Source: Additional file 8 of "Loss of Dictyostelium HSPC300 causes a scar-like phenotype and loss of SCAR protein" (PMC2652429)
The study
The authors disrupt the gene for HSPC300, the smallest of the five proteins in the SCAR/WAVE complex, which links signalling to actin polymerisation. They test what this does to the complex and to cell movement, growth and development in Dictyostelium discoideum.

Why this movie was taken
It tests developed cells moving under a thin layer of agar in a cAMP gradient; Additional file 7 is the matching wild-type movie. The cells here are hspc300 nulls, presumably the NC4A2-derived line IR55, which the paper says it used for its work. Single panel, DIC microscopy, with no fluorescent marker: grey levels show cell outline and surface relief only. The caption gives one frame every 30 s, so 60 frames cover about 30 min; no clock is printed. No scale bar is shown, and the direction of the gradient is not marked. The genotype comes from the caption and file number; no label in the frames confirms it.

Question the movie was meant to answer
How do developed cells lacking HSPC300 move in a cAMP gradient, and what shape and protrusions do they have while doing so?

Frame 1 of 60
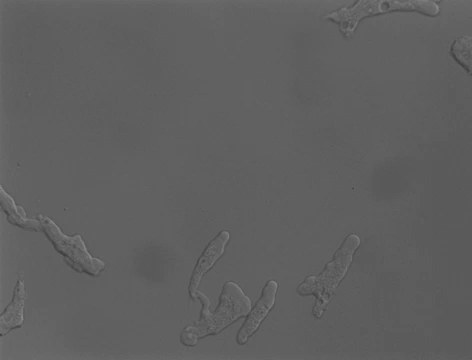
These are developed Dictyostelium amoebae, starved until they can sense cAMP, crawling flattened under agar. Normally, cAMP receptors signal through G proteins to Rac, which activates the five-protein SCAR/WAVE complex. SCAR then switches on Arp2/3, whose branched actin pushes out pseudopods, while myosin II contracts the rear. These cells should lack HSPC300, the complex's smallest subunit, so the movie asks whether they can still polarise and advance, and with what kind of protrusion.

Polarity is evidently not abolished: most cells are elongated, and several lower ones have a smooth, rounded end free of granules, opposite a narrower or knobbed end. The clear caps are probably fronts, where cortical actin or a fresh bleb excludes organelles. Blebs, driven by pressure rather than Arp2/3, are known to be favoured under agar, but one still frame cannot tell them from actin-filled pseudopods. The lower right cell carries lobes and a thin stub at its other end, perhaps a poorly retracted rear. A broader cell meets its neighbour through a thin neck, and cells at the left lie end to end, as in streaming, though contact alone does not prove it. Large vacuoles mark the uppermost cell. Direction and speed remain unknown, as does the gradient's orientation.

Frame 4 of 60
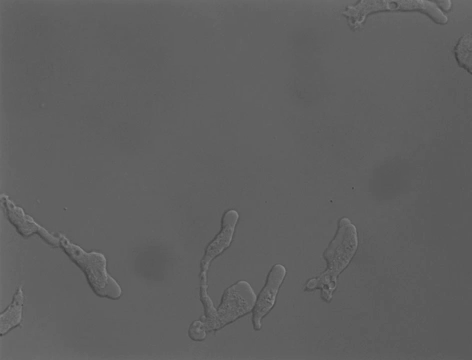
The cells advance with their clear caps leading, so those ends are indeed the fronts. In 90 s several cover a sizeable fraction of their length, so movement persists without HSPC300. The leading cell at the left shows how: a smooth, granule-free lobe appears at its front within one 30 s interval, then another bulges out to one side and steers it. A sharp arc divides each lobe from the granules, perhaps the old cortex left behind by detached membrane. That favours blebbing driven by myosin pressure, though residual Arp2/3-driven protrusion is possible.

Rears follow less cleanly. The lower right cell draws its body forward and thickens, but its knobs and vacuoles trail. The broad cell's thin arm rises with the slender cell's tail, suggesting head-to-tail adhesion, and the left pair also stays linked. The uppermost cell's front now appears forked, unless a second cell has arrived. Headings differ but share one sideways component, so shared guidance is possible but unproven.

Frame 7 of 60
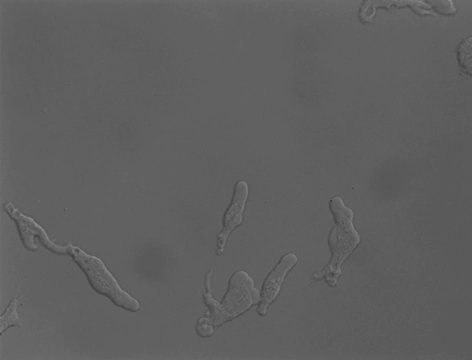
Adhesion and poor rear release, as much as protrusion, now set how far each cell gets. The slender cell pulls against the broad cell until their link thins from a stout arm to a barely visible strand between its tail and a filament on the broad cell's arm. Its front then advances about twice as far in 30 s as in either preceding interval, and its tail shortens, consistent with a tether having held it back. The link could be adhesion or a residual cytoplasmic bridge.

The broad cell makes a large clear front, then flank lobes with arcs inside, yet its vacuolated rear barely moves. The lower right cell's side lobe persists for at least 30 s before flattening, while its front advances and its rear trails fine, probably retraction, fibres. Such lobes fit blebs later stabilised by rebuilt cortex, but 30 s sampling misses their expansion, so Arp2/3-driven growth remains possible.

At the left, the leader smooths its side lobe into a straight front; its still-tethered follower starts a side protrusion.

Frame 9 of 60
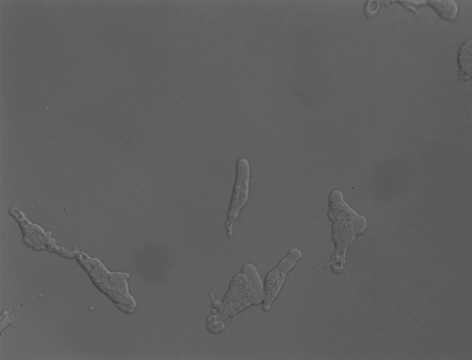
Where each cell protrudes now largely decides how far it gets. The slender cell's last strand breaks, leaving a curled filament on the broad cell's arm, and with a single smooth front it advances steadily through both 30 s intervals, drawing its tail along. The left leader instead forms a large clear lobe on its flank within 30 s, and its original tip almost stalls. The lower right cell also divides its effort: its tip creeps forward while clear lobes form successively along its flank, though its rear now catches up. A side lobe probably diverts pressure and cytoplasm from the existing front, although cause and effect could be reversed.

The broad cell turns such a lobe into its new front, while granules fill the stalled older one. Sudden smooth lobes still favour blebbing, but this lobe's sharp inner boundary remains visible 30 s later. Old bleb cortex has a half-life of only about 4 s, or 11-13 s under load (PMC7007555), so repeated blebs or an actin-rich, granule-excluding zone may maintain it.

The follower absorbs its side protrusion but does not gain on the leader, whose rear moves on slightly faster, so their link thins.

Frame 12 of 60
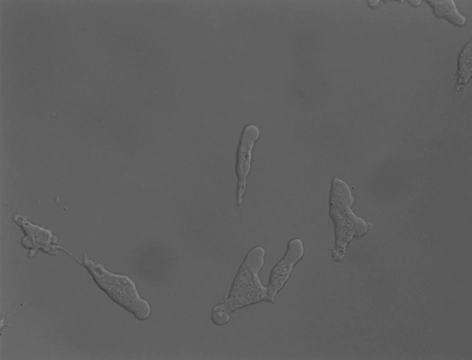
The left leader settles its competition between fronts. Its flank lobe swells over 30 s while the tip stalls, then lobe and tip merge into one front and advance resumes, ending in a smooth, granule-free cap bulging past a slight neck. That supports the idea that side lobes divert effort, and the cap again resembles a bleb.

The follower loses ground: its front arm collapses into a thin thread joining it to the leader, and its body shortens and sprouts small rounded knobs, probably blebs from a contracted, weakly polarised cell.

The lower right cell keeps two competing fronts. Both taper, then refill as rounded clear lobes within 30 s, suggesting retraction and renewed expansion, though rebuilt actin could contribute.

The slender cell still advances steadily. The broad cell extends its new front, but its flank is drawn to a point where its neighbour's tail holds on, consistent with persistent adhesion.

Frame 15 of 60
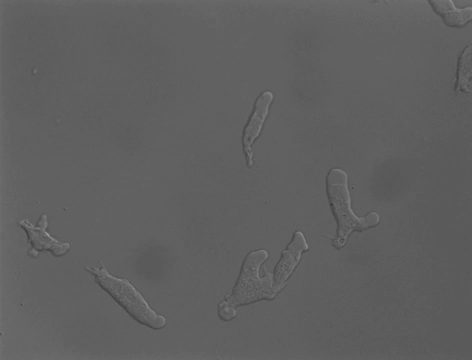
Attachment and splitting of the front continue to cost some cells their progress. The thread between the left pair thins to a fibre at the limit of visibility, yet the leader's tip moves on at much the same slow pace, so that thread is probably not its main brake, unlike the slender cell's earlier link. The follower stays contracted and jagged, then pushes a smooth lobe toward the leader and a second knob elsewhere, so it can still protrude but is poorly polarised.

The lower right cell stretches between two persistent fronts. Its main tip narrows to a point, then within 30 s becomes a broad clear cap, cut off from the granules by a sharp transverse line. This is strong evidence for a bleb leaving its old cortex behind, though actin is unlabelled here.

The broad cell's front hooks toward its still-attached neighbour and stalls, while a small clear lobe fills the notch between them and then takes in granules; the neighbour gains little ground and its cap becomes lopsided. The single-fronted slender cell outpaces them all.

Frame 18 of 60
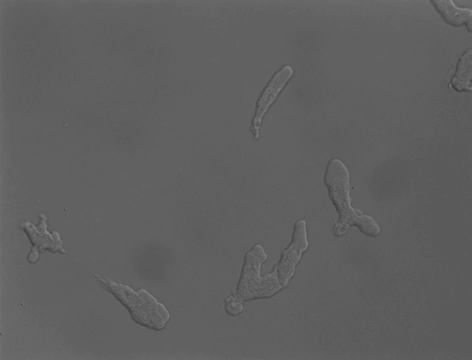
Blebbing-like protrusion continues in all these cells, but turns into travel only where it stays at one end. The left leader shows the failure: smooth lobes swell first on one flank, then on the other, over successive 30 s intervals. Its head becomes scalloped with internal arcs while its tip barely advances, as if pressure repeatedly breaks through weak cortex beside the front. The slender cell keeps renewing a single cap and again travels farthest.

The lower right cell's sharp line behind its cap largely fades within 30 s and granules move forward, as expected if abandoned bleb cortex disassembles. Its side arm turns angular, forks, then refills as a lobe pointing away from the main front. Angular edges suggest some actin-driven shaping or local adhesion, so blebbing may not be everything.

The broad cell's hooked front widens, then narrows with little gain, still joined to its neighbour. The follower's lobe collapses to a point where the fibre to the leader is now drawn straight and clear, so the pair remain linked and the fibre is probably under tension.

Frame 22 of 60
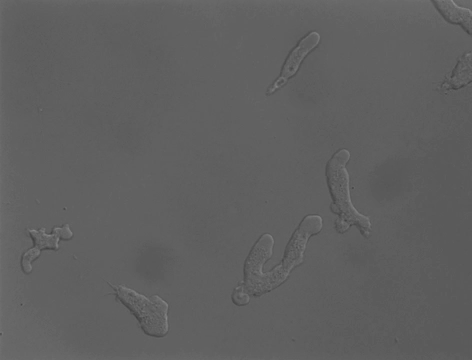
The cells now differ mainly in how well one front suppresses the others. The lower right cell settles its contest late: its side arm curls and keeps a smooth clear cap for at least 30 s, then shrivels within the last interval into an angular stub, probably through myosin-driven retraction. Its main front gains little meanwhile, ending as a narrow clear bud that bends aside, so losing a rival has not yet sped it up.

The left leader's flank lobe swells beside the tip, then both merge into a blunt front while the rear creeps up, so the cell widens more than it travels. Its thread fades to a faint, beaded fibre as the follower draws its lobe off it. The follower extends opposing lobes around a contracted body and goes nowhere, so easing this link does not at once restore polarity.

The single-fronted slender cell still moves farthest, its tail keeping pace. The broad cell and its neighbour both advance, and their border fades to a narrow waist; overlap could explain this, or they may be cytoplasmically continuous, so an adhesive junction is not certain.

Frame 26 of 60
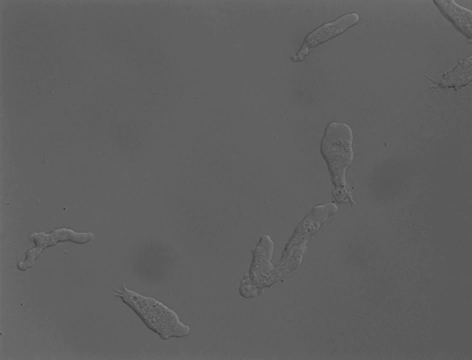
Several cells now resolve competing lobes into a single front, and that lets them travel. The lower right cell shows the sequence: its clear bud lengthens, a second lobe bulges beside it and the tip slows, then the two merge into one broad cap and the tip makes its largest advance. Granules refill behind an internal arc, as expected after blebbing, while the rear gathers its stubs into a narrow tail trailing fine fibres, probably through myosin II contraction.

The left leader turns by letting a flank lobe take over, then buds from it again. The follower leaves the beaded remnant of its thread behind and stretches from a contracted star into an elongated cell with one steadily extending arm, so it recovers polarity after a delay. The slender cell still travels farthest while turning.

In the joined pair, the short arm thins and stalls as the long one advances to the lower right cell's tail. Head-to-tail signalling could guide it there, but shared gradient direction would suffice. A clear arc appears across the long arm's base, marking a cap of the broad cell behind the neighbour's rear. The two are therefore probably separate cells, and the broad cell has two fronts.

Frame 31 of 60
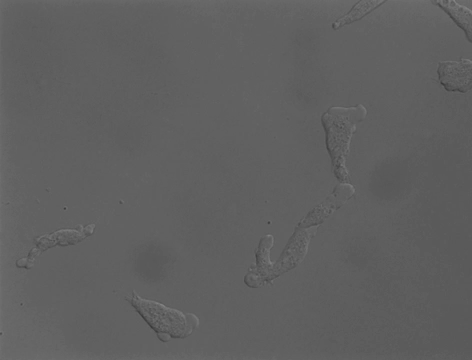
The chain of cells resolves into head-to-tail followers. The border across the long arm stays clear: one cell ends there, and the clear cap of the broad cell behind abuts its rear, while the short, stalled arm is probably the broad cell's second front. The cell ahead keeps its front against the lower right cell's tail as that tail withdraws, renewing its clear cap repeatedly. This fits streaming, by adhesion or cAMP relay, though shared guidance remains possible.

The lower right cell splits its broad cap into two horns. One swells, then the other shoots sideways as a smooth finger within 30 s, and they join into a wide clear front, so it broadens as it advances.

The left leader throws out one large clear cap and later ends with two sharply bordered rounded lobes, strong bleb candidates, for little travel. Its follower's arm swells into a bulb, then shrinks and turns jagged, so its recovery stalls. The slender cell carries its front out of view.

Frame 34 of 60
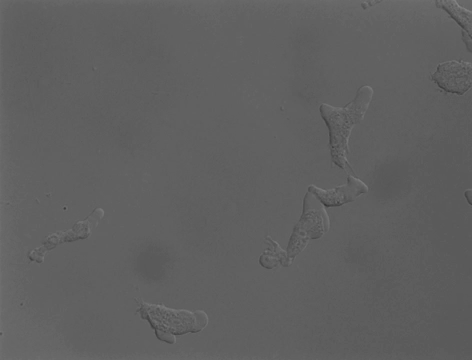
The leading cell of the chain (earlier "lower right") comes to favour one of its two horns. One extends as a smooth finger and granules flow into its base, while the other swells briefly as a clear lobe and then shrinks to a corner, consistent with cytoplasm being redirected into the growing protrusion. Its tail pulls away from the cell behind but draws out fine strands to it, probably adhesions or retraction fibres. The second cell's cap crumples, then sharpens where the strands hold, and pushes a pointed front aside. This angular shape suggests tension, so not every clear front is a free bleb.

The broad cell's front is likewise stretched to the second cell's rear knob while a clear crescent bulges from its flank. Its short arm collapses within 30 s and ends as thin, forked remnants, so the rival front is lost, although its vacuolated rear still trails on a narrow neck.

The left follower rebuilds a smooth cap, lengthens it and draws its rear up, so its stall was temporary. Its former leader merges its lobes, then splits again, gaining little.

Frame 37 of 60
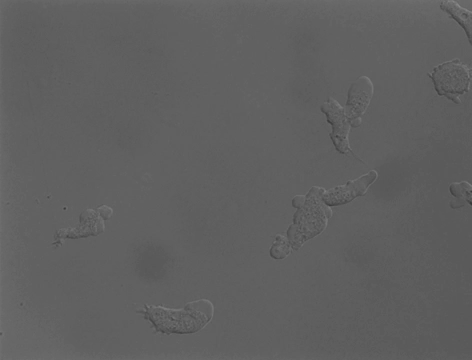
Losing fronts are not reliably shut down here. The chain leader's shrunken horn swells again into a clear lobe within 30 s, narrows, then crumples, while the rival widens and fills with granules. Cytoplasm is probably squeezed into the rival, but a narrow waist remains and a small rounded bleb-like lobe forms there. The rear shortens, leaving one straight retraction fibre.

The second cell rounds its pointed front and extends it as a single smooth finger, its side corner shrinking, as expected if tension from the strands has eased. The broad cell draws in its rear but sprouts rounded lobes on several sides, suggesting that contraction raises pressure without confining blebs to one end.

The left follower contracts likewise: its rear catches up, yet its finger gives way to two lobes with little forward gain. Its former leader loses its flank lobe and bulges a new cap that turns it. A cell entering at the far edge heads oppositely, then becomes lobed, weakening the case for shared guidance.

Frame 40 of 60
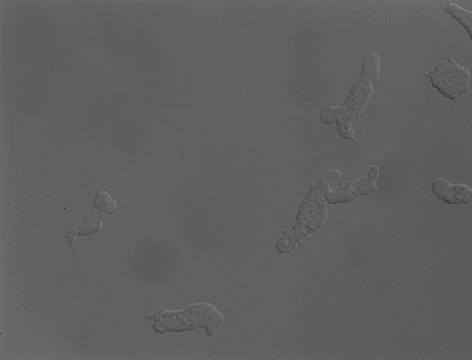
The leading cell of the chain now advances by renewing its front in steps. Its tip pinches to a small nub, swells within 30 s into a round cap beyond a narrow neck, then lengthens while a sharp line holds back the granules that have filled the old front. This sequence strongly suggests a bleb followed by cortex rebuilding. Its losing horn reinflates and ends as a clear lobe, so even a productive front does not suppress its rival, although the waist widens and the rear shortens.

The broad cell absorbs most of its side lobes and pushes one clear cap past the second cell's rear, so its scattered blebbing was temporary. The second cell's finger splits and gains little. The left follower turns with a two-lobed head; its former leader's new cap bends aside into an angular edge, possibly from local adhesion or actin.

The entering cell merges its lobes into one front but still heads oppositely. A rounded, granular cell, at the edge of view since the start, keeps fine spikes, probably filopodia or retraction fibres, and creeps inward only slightly, also away from the others' heading.

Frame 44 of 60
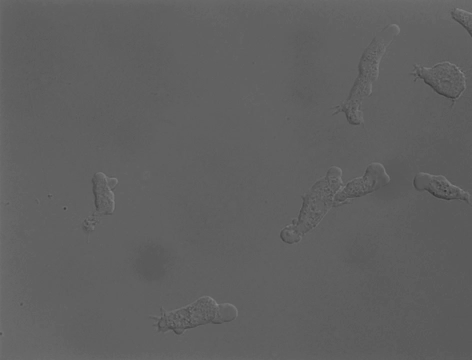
The leading cell of the chain finally shuts down its rival front. The horn shrinks steadily over 2 min to a spiky stub, probably by cortical contraction, while the main front lengthens and granules cross the fading line behind its cap, as expected when old bleb cortex disassembles. A flank lobe appears within 30 s but is soon absorbed, so the cell becomes long and single-fronted.

The former left leader buds a clear lobe on its flank, rounds off its angular front, then inflates a round cap at the tip within 30 s, with a sharp border behind it: another strong bleb candidate. Its former follower gathers its body into the head, but a knobby rear lags on a thin thread, so rear release still limits it.

The second cell merges its finger and corner into a wide cap, gaining little; the broad cell tries a side lobe, then renews its tip. The rounded cell now tapers into a spiky extension that reaches forward, though this could yet be a front or a future rear.

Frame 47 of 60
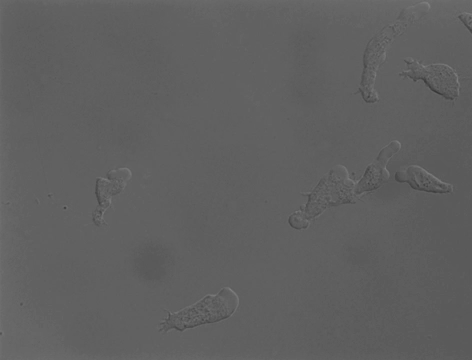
The second cell now breaks its stalled wide cap into a productive finger. Its upper part elongates smoothly over three successive intervals, while the opposite corner rounds into a side lobe that stays small. Granules remain at the finger's base, so this probably reflects repeated blebbing or a stabilised actin cortex rather than one brief expansion. A fine strand from the leader's tail briefly reaches toward this front, then is no longer visible. The single-fronted leader again travels farthest, its rear shortening and losing spikes.

The former left leader shows a cost of rerouting: its cap border fades and granules move forward, but its front widens and bulges sideways with little advance as the rear catches up. Its former follower turns through a flank lobe that replaces the old tip. The broad cell mostly shortens.

The formerly rounded cell creeps spiky-end first while its opposite edge draws in, so that end is probably its front. Its spikes and knobs, unlike smooth caps, hint at actin-driven protrusion. The entering cell still heads oppositely, budding a new cap.

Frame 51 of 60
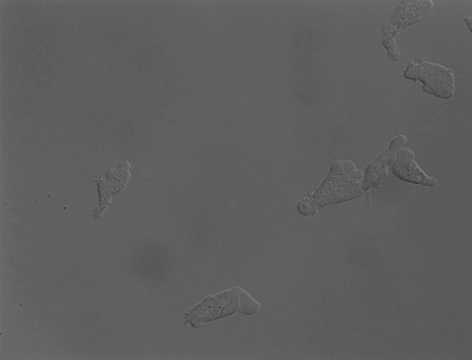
Contact now redirects one front. The entering cell, which had headed opposite to the chain, rounds its cap and extends until it abuts the second cell. Its old direction then stalls, and a clear lobe rises on its flank and swells alongside the second cell's finger, so it now points with the chain. Physical obstruction, adhesion or cAMP sensing could each explain the turn, and it reduces the weight of its earlier opposite heading. The second cell absorbs its side lobe, but its finger tip now gains little.

The former left leader's front becomes squared and notched for about a minute, then throws out a large clear lobe within 30 s, sharply bordered by the old edge. The broad cell's necked cap persists for several intervals, then a second lobe erupts beside it. Both are strong bleb candidates, probably released where the cortex is weak.

The follower's two-lobed cap fills with granules, leaving only a small clear bud at its tip. The chain's leader carries its front out of view, and its trailing tail swings against the spiky cell's extended end, which stops and blunts. Contact could have checked that end, although its own retraction would look the same.

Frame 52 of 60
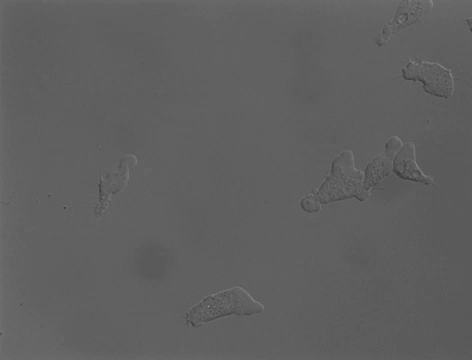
The entering cell commits to its turn: the clear lobe beside the second cell grows taller and broader, while its old rear stays narrow with a fine trailing fibre. The second cell's finger rounds into a clear bulb and tilts away, without gaining ground, behind a waist where the two cells touch. Crowding by the neighbour could cause this, as could cortical contraction at the finger's base; a clear patch also appears on its body at the contact.

The broad cell merges last interval's lobe with its old tip into one wide clear front, and the dividing arc largely disappears. The former left leader does the same: the border behind its lobe fades and its tip tapers with a small gain. Such loss within 30 s supports bleb cortex being dismantled. The broad cell's opposite corner also bears a new clear lobe, although overlap leaves its owner uncertain.

The follower's small bud swells into a round cap beyond a neck. The chain's leader sharply shortens its tail, which comes away from the spiky cell; that cell hardly changes.

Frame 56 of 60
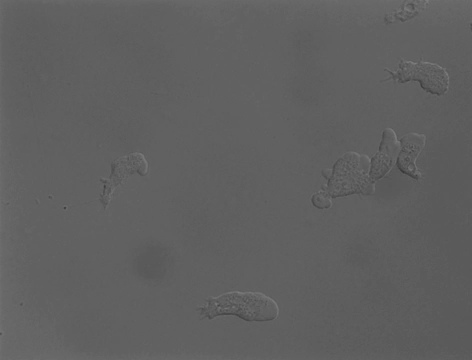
Pressure-driven protrusion seems to be working in repeated rounds here, and it yields travel where successive lobes stay at one end. The former left leader shows this best: a round, sharply bordered lobe bursts from its tapered tip within 30 s, is absorbed, then a second follows and merges into one blunt cap. Its spiky rear draws up, giving a modest net advance.

The broad cell fails after a similar start. Granules fill its old front as a bleb-like lobe appears at the tip and widens, but it then shortens and sprouts lobes on both flanks and at its rear corner. That corner lobe now looks like its own, because the second cell's rear has a separate border. Myosin contraction probably raises pressure throughout, with weak cortex setting where it escapes.

The second cell lengthens its bulb into a finger, so its stall was temporary. The entering cell completes its turn, drawing in its old rear. The follower's cap hooks sideways. The spiky cell extends branching spikes, probably filopodia, from its leading end and creeps on that way, against the general heading.

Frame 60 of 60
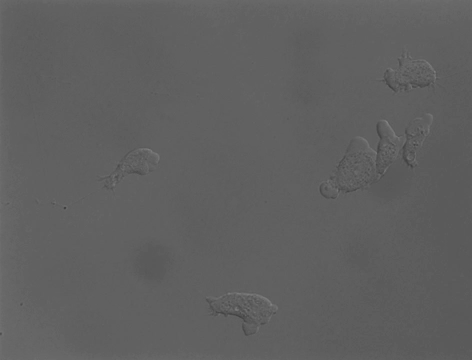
The cells end the movie as they began: able to polarise and move without HSPC300, using mostly smooth, bleb-like fronts, but often unable to keep just one. The broad cell recovers, its flank and corner lobes giving way to a single clear cap within about a minute, although a round rear knob still trails on a neck. The entering cell buds a clear lobe from its front corner within 30 s, extends it, then separates from the second cell and keeps its new heading, so continued contact is not required. The second cell's finger shortens to a round bulb, then lengthens again.

The former left leader does the reverse: its tip stalls as a lobe erupts from its flank, probably diverting pressure. Its follower replaces a forked, angular head with a rounded front and advances. The spiky cell draws its blunt end forward, leaving fine retraction fibres, while its other end broadens into angular lobes. The whole cell shifts by about a fifth of its length, which supports the blunt end being the rear.

Without actin or myosin markers, residual Arp2/3 activity remains possible, and any deficit must be judged against the wild-type movie.

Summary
Developed Dictyostelium normally couple cAMP sensing, through Rac and SCAR, to Arp2/3-driven pseudopods at the front, while myosin II contracts the rear. These cells, presumably without HSPC300, still polarise and crawl, mostly with smooth, granule-free lobes. Lobes appear within 30 s, often beyond a sharp line that later fades as granules move forward. This suggests blebs inflated by contraction-driven pressure, followed by cortex rebuilding. In scar nulls, more frequent blebs and WASP-driven pseudopods together maintain movement (PMC5800805), so Arp2/3 need not be silent here.

Where lobes stay at one end, cells travel. The slender cell is free of its tether by 3.5 min and carries its single front out of view by about 13.5 min. The chain's leader is split between a main front and a side arm from about 4 to 10.5 min, forms one broad cap at about 12.5 min, then splits into two horns from 13 min. It loses its last rival by 21.5 min and its front leaves view by about 24 min. Others spend long periods with flank lobes or poorly released rears. A head-to-tail chain is clear from about 13 min. A cell that entered heading oppositely turns between about 24 and 27.5 min. By 29.5 min, most remaining cells are polarised, but side lobes persist.

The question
Partly answered. Cells presumed to lack HSPC300 move, elongate and turn. Most net displacement shares one sideways component, compatible with chemotaxis, but the spiky cell moves steadily the other way and the gradient is unmarked. Fronts are mainly rounded clear lobes, often bordered and bleb-like (frames 15, 31, 47), and commonly multiple or split. Rears are often knobbed or spiky and trail fibres. The single-fronted slender cell moves about 0.25 cell lengths per min; the left leader, its follower and the spiky cell manage only about 0.07.

In the wild-type movie, two isolated cells move at about 0.15 and 0.09 lengths per min. Many wild-type fronts look broader, with angular or ruffled edges, but clear caps, an occasional round lobe, split fronts, trailing threads and spiky cells occur there too. The nulls therefore seem to rely more on rounded, multiple lobes and to vary more in speed, but so few cells cannot prove a defect. Blebbing is an inference: 30 s sampling misses expansion, actin and myosin are unlabelled, agar itself favours blebs, and clear rounded fronts can also be full of actin, as in coronin nulls (PMC13064307).

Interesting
1. The broad cell carries a round rear knob throughout (frames 1–60). It could be a poorly retracted uropod, a cytoplasmic fragment from failed division, or a small adherent cell. Persistence is clear; identity is uncertain. Membrane and nuclear labels, with photobleaching across the neck, would test continuity.

2. Neighbouring lobes often merge or take over, and flank lobes often coincide with a stalled tip (frames 9, 12, 26, 60). Fronts may compete for shared pressure and cytoplasm. I am moderately confident of the association, not of the cause. Fast imaging of actin, myosin II and a Rac-activity reporter, plus local cortex weakening, would test it.

3. One spiky cell, at the edge of view from the start, moves more than half its length against the general heading (frames 40–60), about as fast as the left leader. Its spikes may be filopodia made by formins and VASP, or retraction fibres; cell condition or developmental state may differ. Spiky cells also occur in the wild-type movie, so spikiness is probably not a result of losing HSPC300. Labelled VASP or dDia2, with a developmental reporter, would distinguish these.

